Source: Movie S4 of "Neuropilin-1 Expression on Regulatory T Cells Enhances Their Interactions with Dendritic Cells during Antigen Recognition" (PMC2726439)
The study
The authors mix freshly isolated mouse CD4+ T cells, either CD4+CD25+ regulatory T (Treg) cells or CD4+CD25− helper T cells, with immature dendritic cells (iDCs) grown from bone marrow. They film the live co-cultures, measure how long each T cell stays in contact with an iDC, and test which molecules matter.

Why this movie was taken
It is one of the antibody-blocking tests. Treg cells and iDCs, with no antigen added, are filmed with an antibody against ICAM-1, an adhesion molecule on the iDC that binds LFA-1 on T cells. Cells were first Fc-receptor blocked, then incubated with the antibody (10 µg/ml), which stayed present during filming. Single panel, transmitted light (DIC), no fluorescent marker; the two cell types are told apart by size and shape. 40× objective, 37 °C, one image every 10 s for 20 min, starting about 5 min into co-culture. The view is a crop of a larger field; no scale bar or printed clock.

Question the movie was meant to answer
How do Treg cells and iDCs contact each other, and for how long, when ICAM-1 is targeted by antibody?

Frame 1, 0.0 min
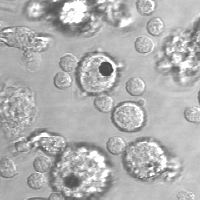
Small, round Treg cells share the dish with much larger, granular iDCs, some of which extend ruffles or veils. The sharp-edged dark body in the central iDC, and a similar one in the large lower iDC, are probably engulfed or attached particles, perhaps cell-isolation beads, which would fit the phagocytic habit of immature DCs.

T cells normally crawl over DCs, sampling their surface. Chemokine or receptor signals can switch LFA-1 to its high-affinity state. LFA-1 then grips ICAM-1 and, through talin, links that grip to actin, so the T cell can flatten against the DC and stay. With no antigen added, any lasting attachment must rely on adhesion itself, perhaps helped by TCR recognition of self-peptide–MHC. The antibody should occupy ICAM-1 and test how much Treg cells depend on it, though blockade may be incomplete. LFA-1's other ligand ICAM-2 may add little: it was undetectable on LPS-treated bone-marrow DCs in another study [PMC6682365].

About 5 min into co-culture, several Treg cells already touch or nearly touch iDCs: one of a pair abuts the central iDC, another sits between that iDC and its smaller neighbour, and others border the lower large cells. Most remain round, without an obvious leading edge or broad, flattened interface. They therefore look weakly engaged, but one frame cannot separate adhesion from chance proximity; contact duration will.

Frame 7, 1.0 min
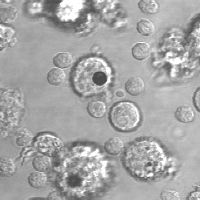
The iDCs do most of the moving, reshaping their actin-rich edges while nearby Treg cells stay round. The veiled iDC near the upper edge draws in its trailing veil and travels nearly two Treg-cell diameters, and is now largely out of view. The central iDC withdraws its side projection within about 30 s, then ruffles toward the Treg cell below. Its dark particle shifts more than the cell does, suggesting internal transport or cell rotation. Below left, another iDC's folded veil opens into thin processes beside a small cell. Such probing is probably driven by Rac/Cdc42-dependent actin assembly, which need not involve ICAM-1.

The Treg cell between the two iDCs opens a narrow gap from the smaller one, staying close to the central iDC. The nearby pair largely follows the central iDC, while Treg cells bordering the lower iDCs hold position. None visibly spreads or polarizes, so contacts look loose, though residual adhesion or simple crowding could keep them together. One minute cannot establish whether the antibody shortens contacts.

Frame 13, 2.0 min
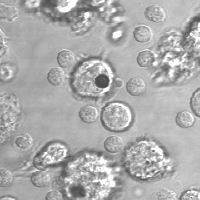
Contacts form and loosen mainly because iDCs move, while most Treg cells stay round. The central iDC briefly pushes a thin process toward the smaller round iDC, then largely retracts it. The Treg cell between the two slips away from the central iDC, travelling alongside the smaller one without closing the narrow gap. Unseen tethers or local drift of loosely attached cells could explain this pairing. The medium is clearly still moving: out-of-focus bodies cross above the dish within tens of seconds, and one settles beside the flat iDC at the left. The large lower iDC also pulls away from a nearly stationary Treg cell, suggesting that any bonds there were too weak to drag it along.

Contact is still possible: a Treg cell shifts late in this minute against the ruffled edge of the iDC at the upper right. Below left, the veiled iDC elongates and sweeps its margin across a Treg cell, which is now largely hidden. This probably reflects actin-driven membrane extension, but overlap alone does not show adhesion or engulfment. These mixed outcomes fit weakened holding, without yet showing that the antibody caused it.

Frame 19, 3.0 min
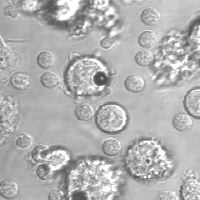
One Treg cell now clearly leaves an iDC. The upper member of the pair beside the central iDC starts at its margin, then moves away between about 2.4 and 3.0 min, opening a gap of roughly one cell diameter. Its partner stays near the iDC. The leaving cell remains round, with no trailing tether, as expected if few adhesive bonds resisted separation; its own motility or fluid flow could supply the force. Several rounded cells, including both central iDCs, shift slightly the same way while broader iDCs hold place, as local drift would produce, but drift this small does not account for the full departure.

Sedimentation supplies a new encounter: a bright body floating above the dish drops into focus by 2.5 min as a small, smooth oval cell, which reaches the upper iDC cluster's fringe by 3.0 min. Other contacts persist: a Treg cell stays against the ruffled iDC at the upper right, and a neighbour approaches it. Below left, the veiled iDC draws in its fringe, leaving two rounded bodies at its edge, probably partly covered Treg cells but possibly folded veil. Holding is thus uneven, and without a control the antibody's effect remains unproven.

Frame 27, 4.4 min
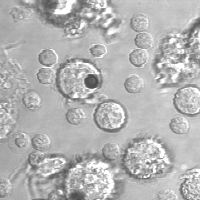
Several Treg cells come free of iDCs in the same interval, strengthening the case for weak holding. The Treg cell against the upper-right ruffled iDC slips off its edge between about 3.2 and 3.7 min and ends clear of it, lined up with two other Treg cells. The one beside the smaller round iDC opens a gap of about half a cell diameter. The small oval cell, newly settled, leaves the upper iDC cluster's fringe, its outline changing orientation as if tumbling. It is smoother and smaller than the Treg cells, so it may be a small lymphocyte or a red cell, and its contacts should not be counted as Treg contacts with confidence.

Below left, the upper rounded body emerges intact from the veiled iDC by about 3.4 min, so it was a covered Treg cell, neither folded veil nor engulfed. The other body's identity remains unclear as the iDC spreads thin veils.

The iDCs still bring cells together: the central one moves back toward the Treg pair, nearly closing the gap to the lower member. Another Treg cell stays beside the round iDC at the right. Probing and encounter thus continue while many contacts fail to last, as expected if ICAM-1 mainly stabilizes attachment, though only a control comparison could show that.

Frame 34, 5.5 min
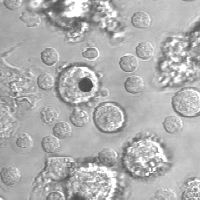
The Treg cells keep moving on from iDCs, and one contact is seen to start and end within this interval. The small oval cell, possibly a lymphocyte, reaches the central iDC's margin near 4.7 min, is off it by about 5.0 min and then backs farther away. A touch this short suggests that probing did not mature into stable adhesion.

Below left, the Treg cell at the veiled iDC's edge leaves completely and travels with another Treg cell about one cell diameter in a minute. A nearby Treg cell barely moves, so uniform drift cannot explain this, though local flow, or pushing by the spreading veil, might. The row of three Treg cells also disperses.

Other encounters persist or renew: the central iDC's lower fringe reaches the Treg cell beneath it, and another Treg cell settles against the large lower iDC. The central iDC's dark particle comes to lie farther inside the cell outline. Internal transport or turning of the cell could do this, so it does not decide whether the particle is inside or on the surface. With contacts forming but several failing to hold, weak stabilization still fits best; the antibody's role remains unproven without a control.

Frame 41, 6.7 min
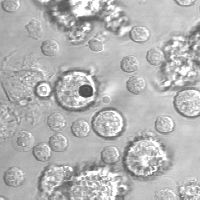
Contact with the central iDC again fails to last. The Treg cell beneath it stays joined to the iDC's ruffled lower margin until about 5.9 min, then separates and is clear by 6.4 min, even though the iDC itself shifts the same way. The Treg cell by the round iDC at the right also moves off. Turnover runs both ways: another Treg cell approaches the large iDC at the upper right and reaches its edge by 6.7 min, while the one at the lower iDC stays close, so the antibody does not prevent encounters.

Left of the central iDC, a Treg cell becomes compact, bright and dark-ringed within about 10 s, between 5.7 and 5.9 min. Cells still settling from above have looked the same, so it has probably been lifted off the dish and out of focus; its neighbours do not change. The flat iDC beside it then spreads a broad sheet up to it, probably by actin-driven protrusion and perhaps partly beneath it; no engulfment is seen. Below left, the veiled iDC instead gathers its sheet into a compact, ruffled lobe after 6.1 min, so iDC probing remains vigorous.

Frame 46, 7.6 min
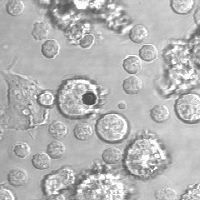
Treg–iDC contact keeps turning over: one attachment ends as another forms. The Treg cell that had just reached the upper-right iDC comes away by about 6.9 min and stays clear, settling beside two other Treg cells, so that touch left no durable bond. Conversely, the small oval cell moves onto the upper iDC cluster by about 7.1–7.2 min and stays against it, looking elongated. Another Treg cell narrows its gap to the large ruffled iDC as the lower iDC draws back. Some adhesion may thus remain, through unblocked ICAM-1 or other ligands, although the oval cell's identity is uncertain.

The central iDC builds short processes, probably actin-based, toward its smaller round neighbour; the Treg cells below remain separate although it moves closer. The flat iDC gathers its sheet into a sharper outline with a folded, ruffled margin after 7.2 min. The compact Treg cell at its edge stays bright and dark-ringed while the sheet reaches it, so it probably remains raised off the dish; it shows no blebbing or engulfment.

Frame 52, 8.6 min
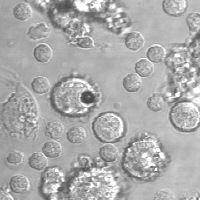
The compact Treg cell beside the flat iDC drops back to normal: between about 7.7 and 7.9 min it regains an ordinary Treg cell's size and texture, then sits free. So fast a return fits a cell that had been lifted, and perhaps squeezed, at the iDC's edge and then settled into focus; shrinkage by dying would not reverse. The flat iDC meanwhile draws in its sheet and becomes a compact oval by 8.6 min, probably through actomyosin contraction, without dragging the Treg cell along, so any bonds between them were weak.

Elsewhere, contacts keep forming. One Treg cell moves up to the upper-right iDC's edge, and another reaches its lower fringe. The Treg cell beside the large ruffled iDC slips off and comes close to the round iDC above it, while the lower iDC raises a curled ruffle nearby. The small oval cell remains at the upper cluster and becomes tapered by 8.6 min, which could reflect active crawling or a pull from a persisting attachment. Encounter and probing therefore continue despite the antibody; its effect on duration still needs a control.

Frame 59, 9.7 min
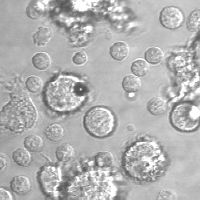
The small oval cell ends its contact with the upper iDC cluster: it detaches at about 9.0 min, after nearly two minutes of attachment, then lies free. Its outline stays changeable before rounding up, and no tether drags the iDC along. The contact thus outlasted earlier touches but did not become durable.

Other encounters start as this one ends. One Treg cell moves onto the left edge of the upper cluster, while another drifts away from its right side. Below, the Treg cell near the round iDC drops back to the large lower iDC, whose ruffles partly overlap it. A second Treg cell reaches the same ruffled border by 9.7 min, and a thin process rises nearby from the veiled iDC, probably actin-based probing. Both remain rounded, so capture is not established.

The flat iDC retracts its lower fringe and becomes teardrop-shaped, probably by contraction. The two central iDCs and several lower Treg cells shift leftward, so local flow may contribute to these partings. Encounters clearly persist despite the antibody.

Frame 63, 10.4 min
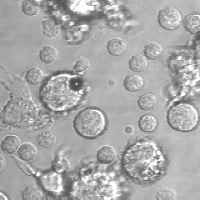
The iDCs now search farther outward. The veiled iDC below left builds its hair-thin process into a tapered dendrite longer than a Treg cell, which touches one Treg cell by about 10.1 min and by 10.4 min ends beneath a touching pair. Its body is drawn to a corner there, suggesting tension along an actin-rich process. Both Treg cells stay round.

The flat iDC pushes a new ruffled lobe under the central iDC. A sheet arches over the Treg cell between the veiled and large lower iDCs from about 9.9 min, leaving it partly hidden; overlap cannot show firm adhesion or uptake. Nearby, the Treg cell that lay under the large iDC's ruffles comes free by 10.4 min.

The central iDC gains contacts with a Treg cell at its side and the small oval cell near its dark particle, partly because it shifts toward the first. A cell above the focal plane settles between the right-hand iDCs, so sedimentation also feeds encounters. Contact initiation persists; duration remains the issue.

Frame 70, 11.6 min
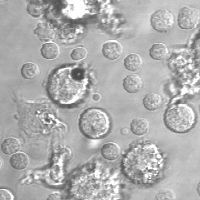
The veiled iDC redirects its search. It shortens the long dendrite that ended under the Treg pair by about 11.1 min, leaving both cells behind undragged, so that touch formed little lasting grip. From about 10.6 min it raises a second process toward the Treg cell below the flat iDC. This thickens after 11.3 min, and that Treg cell ends at its tip while a neighbour becomes largely covered. Actin-driven extension followed by actomyosin pulling could explain the approach, but drift is possible, and overlap does not prove capture.

The flat iDC advances about a Treg-cell diameter and spreads a thin sheet, its granules gathering near a short process on the advancing side. This resembles crawling with organelle repositioning.

The central iDC moves away from the Treg cell at its side. It keeps hold of the small oval cell longer: short processes beside its dark particle bridge the gap to that cell until about 11.3 min, before it lies just clear by 11.6 min. This is a visible link between cells, although the oval cell may not be a Treg cell. Meanwhile another Treg cell nears the large ruffled iDC. Brief encounters continue, although blockade alone cannot be credited.

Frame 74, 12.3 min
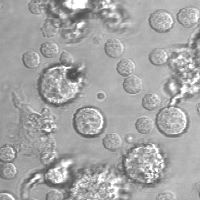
The two lower-left iDCs exchange roles: the veiled iDC retracts while the flat iDC spreads. The veiled iDC loses its upright process by about 11.9 min and rounds up beneath a bright ruffle, keeping a curved dendrite on its far side, probably through actomyosin contraction. Meanwhile, the flat iDC trails thin strands to a rounded, granular body left where the process tip had been, then extends its sheet down to it by 12.1 min. The body may be a partly covered Treg cell or an iDC lobe, so I would not count it as a Treg contact.

The small oval cell returns to the central iDC by about 11.9 min and still touches it at 12.3 min, tapering and staying attached as the iDC shifts sideways. If it is a T cell, residual ICAM-1 or other ligands could allow such repeat contact; if it is a red cell, the iDC's own short processes may be holding it. Another Treg cell and the right-hand round iDC converge almost to touching, whereas the Treg cell nearing the large ruffled iDC moves off.

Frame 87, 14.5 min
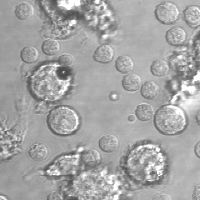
Treg cells come out from under two iDCs without being held. As the flat iDC crawls away, trailing a long, thin process, it uncovers the granular body below it. By 13.8 min this is a separate, round cell of Treg size, so it was a covered T cell and not an iDC lobe. A second Treg cell appears from about 14.1 min between the veiled and large lower iDCs, still touching the veiled one but intact.

The veiled iDC raises a process from 13.4 min that reaches the small round iDC by about 14.0 min, then shortens as the body spreads into a wedge, probably through actin turnover. The central iDC also extends a lobe to that same neighbour as the two converge.

The small oval cell touches the central iDC until about 13.4 min, comes just clear at 13.6–13.8 min, then returns against the dark particle by 14.1–14.3 min. Short, spiky iDC processes meet it there, and it flattens or cups as it turns, as a soft, smooth cell such as a red cell could. This is repeated contact, not one unbroken hold. Meanwhile one Treg cell drifts off the upper cluster, and another, settling from above, lands beside the upper-right iDC. Durations clearly vary despite the antibody.

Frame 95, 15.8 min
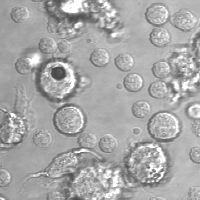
The small oval cell's repeated contact with the central iDC ends: it slips from the iDC's upper edge after 14.6 min and is clear by 15.0 min, about 3 min after it first returned, with one short break in between. It then settles beside a Treg cell, with no visible tether, so repeated contact and shape change did not make this attachment durable. The iDC withdraws its lower lobe and builds a soft bleb or ruffle on another side. Its body shifts over the dark particle, which moves less over the dish and now lies well inside the outline; this could be rotation and does not show that the particle is internal.

The veiled iDC briefly pushes a process to the small round iDC at 14.6 min, then arches a long dendrite over the adjoining Treg cell. That cell still moves out, round and intact, by about 15.6 min, and the dendrite remains extended without it. Actin-driven reach thus continues, but holding is weak.

On the right, one Treg cell parts from the round iDC. At the upper-right iDC a Treg cell touches the edge from about 14.6 min and stays, and a second comes close to it from 15.1 min.

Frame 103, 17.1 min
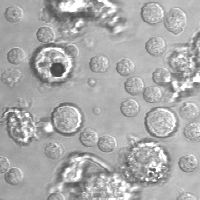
The central iDC suddenly loses its hold on the dish and rolls. Between about 17.0 and 17.1 min its body jumps by about two-thirds of a Treg-cell diameter, and its lateral ruffle goes from view. The dark particle ends on the opposite side of the cell, yet it hardly moves over the dish: the body passes across it. That fits a cell rolling over a particle on or near its underside, or pivoting past one stuck to the glass. Release of a strained attachment, or a push from the medium, could explain a move this fast; crawling would be slower. The iDC ends partly overlapping the small oval cell, and the neighbouring Treg cell is displaced, so this encounter is mechanical.

The flat iDC withdraws its tall sheet and becomes a compact oval by 17.0 min. The veiled iDC retracts its trailing process but keeps its arched dendrite, probably by local actomyosin contraction.

At the upper-right iDC, one Treg cell opens a slight gap at 16.0–16.5 min, then presses back against the edge and overlaps it, while another moves off. Holding remains uneven, and floating bodies moving quickly through the field suggest medium currents, which also complicate attributing separations to the antibody.

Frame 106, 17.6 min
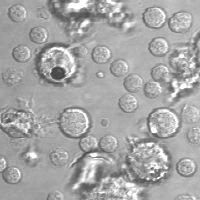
The iDCs resume probing, but Treg contacts still come and go. After rolling, the central iDC stays nearly in place and rebuilds a thin process and a faint veil on one side. The small oval cell beside it moves outward and dims, probably lying partly beneath that veil or out of focus. On the opposite side, a Treg cell that touched the iDC's rim separates by 17.6 min, still round and without a tether.

Fine strands appear between the flat iDC and the small round iDC as their gap widens. They could be newly extended filopodia or adhesive fibres pulled taut by the separation. The veiled iDC broadens its arch into a dome, probably by actin-driven extension, and meets a Treg cell that the round iDC now also touches. Being approached from both sides makes this partly crowding, not proof of adhesion.

At the upper-right iDC, one Treg cell remains at the edge, so some associations persist despite the antibody.

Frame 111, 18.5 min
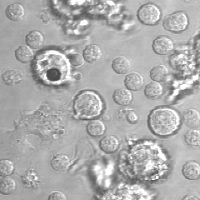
The small round iDC now appears to tow a Treg cell. It moves a little over one Treg-cell diameter away from the veiled iDC, and the Treg cell goes about three-quarters as far in the same direction while staying at its rim. The neighbouring Treg cell hardly moves, so crowding or a shared current explains this less well. Residual LFA-1–ICAM-1 bonds or other ligands could supply the grip, although the Treg cell remains round.

The veiled iDC collapses its dome by about 18.0 min, leaving faint folds between nearby Treg cells, probably a flattened sheet. The flat iDC spreads abruptly from 18.0 to 18.2 min into a thin, granular sheet advancing toward the round iDC. Their strands persist until about 18.3 min, then are no longer evident, so they probably detached or retracted.

The small oval cell is clearly visible again against the central iDC from 17.8 min, smooth and round, with short iDC processes along its flank. This could be the start of capture or only ruffling beside it. On its other side, the central iDC shifts into contact with a Treg cell by 18.5 min. Holding thus remains variable despite the antibody.

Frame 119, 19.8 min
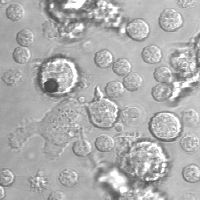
The suspected tow does not last: the Treg cell below the small round iDC separates by about 19.2–19.3 min and drops away as that iDC moves the other way. Any grip was therefore brief, and local drift may have helped carry the Treg cell. By 19.8 min, thin processes from the flat and veiled iDCs reach or overlap this Treg cell, which stays round.

From 19.2 min, the small round iDC grows a pointed process most of a Treg-cell diameter long, probably by actin assembly. The flat iDC spreads its granular sheet up to it, leaving a narrow tail behind.

The central iDC parts from the Treg cell on its other side. The small oval cell slides along its rim at 18.7 min and is gone by 18.8 min; it may have floated off, slipped beneath the iDC or been engulfed, and nothing visible decides which.

At the upper-right iDC, one Treg cell has now stayed against or overlapping the edge since about 16.7 min, the longest unbroken Treg contact yet, and a second joins it from about 19.0 min while another moves away. Encounters remain frequent and holding uneven; attributing this to the antibody requires measured control durations.

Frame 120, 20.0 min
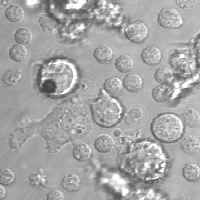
The last 10 s or so repeat the pattern: iDCs reach out, but a touched Treg cell is not held. The flat iDC's thin process is no longer evident on the Treg cell below, which now sits clear, round and undeformed, so the touch in my last note left no durable grip. The flat iDC keeps spreading its granular sheet toward the small round iDC. That neighbour shifts away as its pointed process shortens into a broad cone, probably through actin turnover and contraction. Its sharp corner facing the sheet suggests a strand pulling between the two iDCs. The cone now nearly meets a Treg cell above.

The Treg row nearby loosens, so contacts between T cells are also weak. Two Treg cells still hold at the upper-right iDC. Overall, the movie shows frequent encounters and many short contacts, with some persisting; weakened LFA-1–ICAM-1 adhesion would explain this, but drift contributes and only control durations can establish the antibody's effect.

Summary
A Treg cell stays on an iDC when LFA-1, switched to high affinity, grips ICAM-1 and couples that grip to actin; here antibody targets ICAM-1. The iDCs supplied much of the active searching. The veiled iDC extended a long dendrite to a Treg pair (10.1–10.4 min), then shortened it without dragging them. The flat iDC repeatedly spread and contracted, ending as a broad sheet, so actin remodelling stayed vigorous. Treg cells mostly remained round and touched iDCs without visibly flattening. One left the central iDC at 2.4–3.0 min; another left the upper-right iDC at 3.2–3.7 min. The longest unbroken Treg contact, at the upper-right iDC, ran from about 16.7 min to the end, after a looser one from 14.6 min. A small, smooth oval cell that settled from above, possibly a red cell, stayed on the upper cluster for nearly 2 min (7.1–9.0), then touched the central iDC on and off (11.9–15.0). Treg cells covered by iDC veils emerged intact by 3.4 and 13.8 min. Settling cells, drift, and the central iDC's rolling at 17.0–17.1 min also made and broke contacts.

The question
With anti-ICAM-1 present, Treg cells and iDCs still meet often, through iDC probing, settling, drift and perhaps T-cell motility. Many followed Treg contacts end within seconds to a minute or so, without tethers or lasting deformation (2.4–3.0, 3.2–3.7, 6.7–6.9 min); the longest unbroken one lasts just over 3 min and is cut off by the end of filming. The paper's comparison movies look different. With isotype antibody (Movie S6), one Treg cell stays wedged between two iDCs throughout, and another stays on a moving iDC from about 1–2 min to the end. Without antibody (Movie S2), two Treg cells stay on one iDC for all 20 min. This supports ICAM-1 stabilizing contacts more than permitting encounters. It is not proof: each movie is one selected crop, and followed Treg cells here, including free ones, wander about 0.1–0.4 cell diameters per minute, against about 0.1 or less in those two movies. Weaker attachment to the dish or stronger currents may therefore cause some separations.

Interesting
1. The small round iDC, smooth at 15.8 min, grows a pointed process from 19.2 min as the flat iDC spreads toward it. Strands had linked the two earlier. The iDCs may signal to or pull on each other; confidence is low to moderate. Membrane and actin labels, with laser cutting of strands, would test this.

2. When the central iDC rolls, its body moves about two-thirds of a Treg-cell diameter while its dark particle hardly moves over the dish. The particle may be an isolation bead on the underside, stuck to the glass, or inside the cell. Bead uptake or binding could alter iDC maturation or adhesion. Association with the cell is fairly certain, internalization is not. Confocal membrane imaging and comparison with bead-free iDCs would help.

3. A Treg cell beside the flat iDC becomes compact and dark-ringed within 10 s (5.7–5.9 min), like cells still settling from above, then recovers by 7.9 min. The iDC's sheet probably lifted or squeezed it, which could let iDCs mechanically stimulate T cells; the recovery is clear, the cause uncertain. 3D imaging with membrane and calcium dyes could separate compression, lifting and signalling.

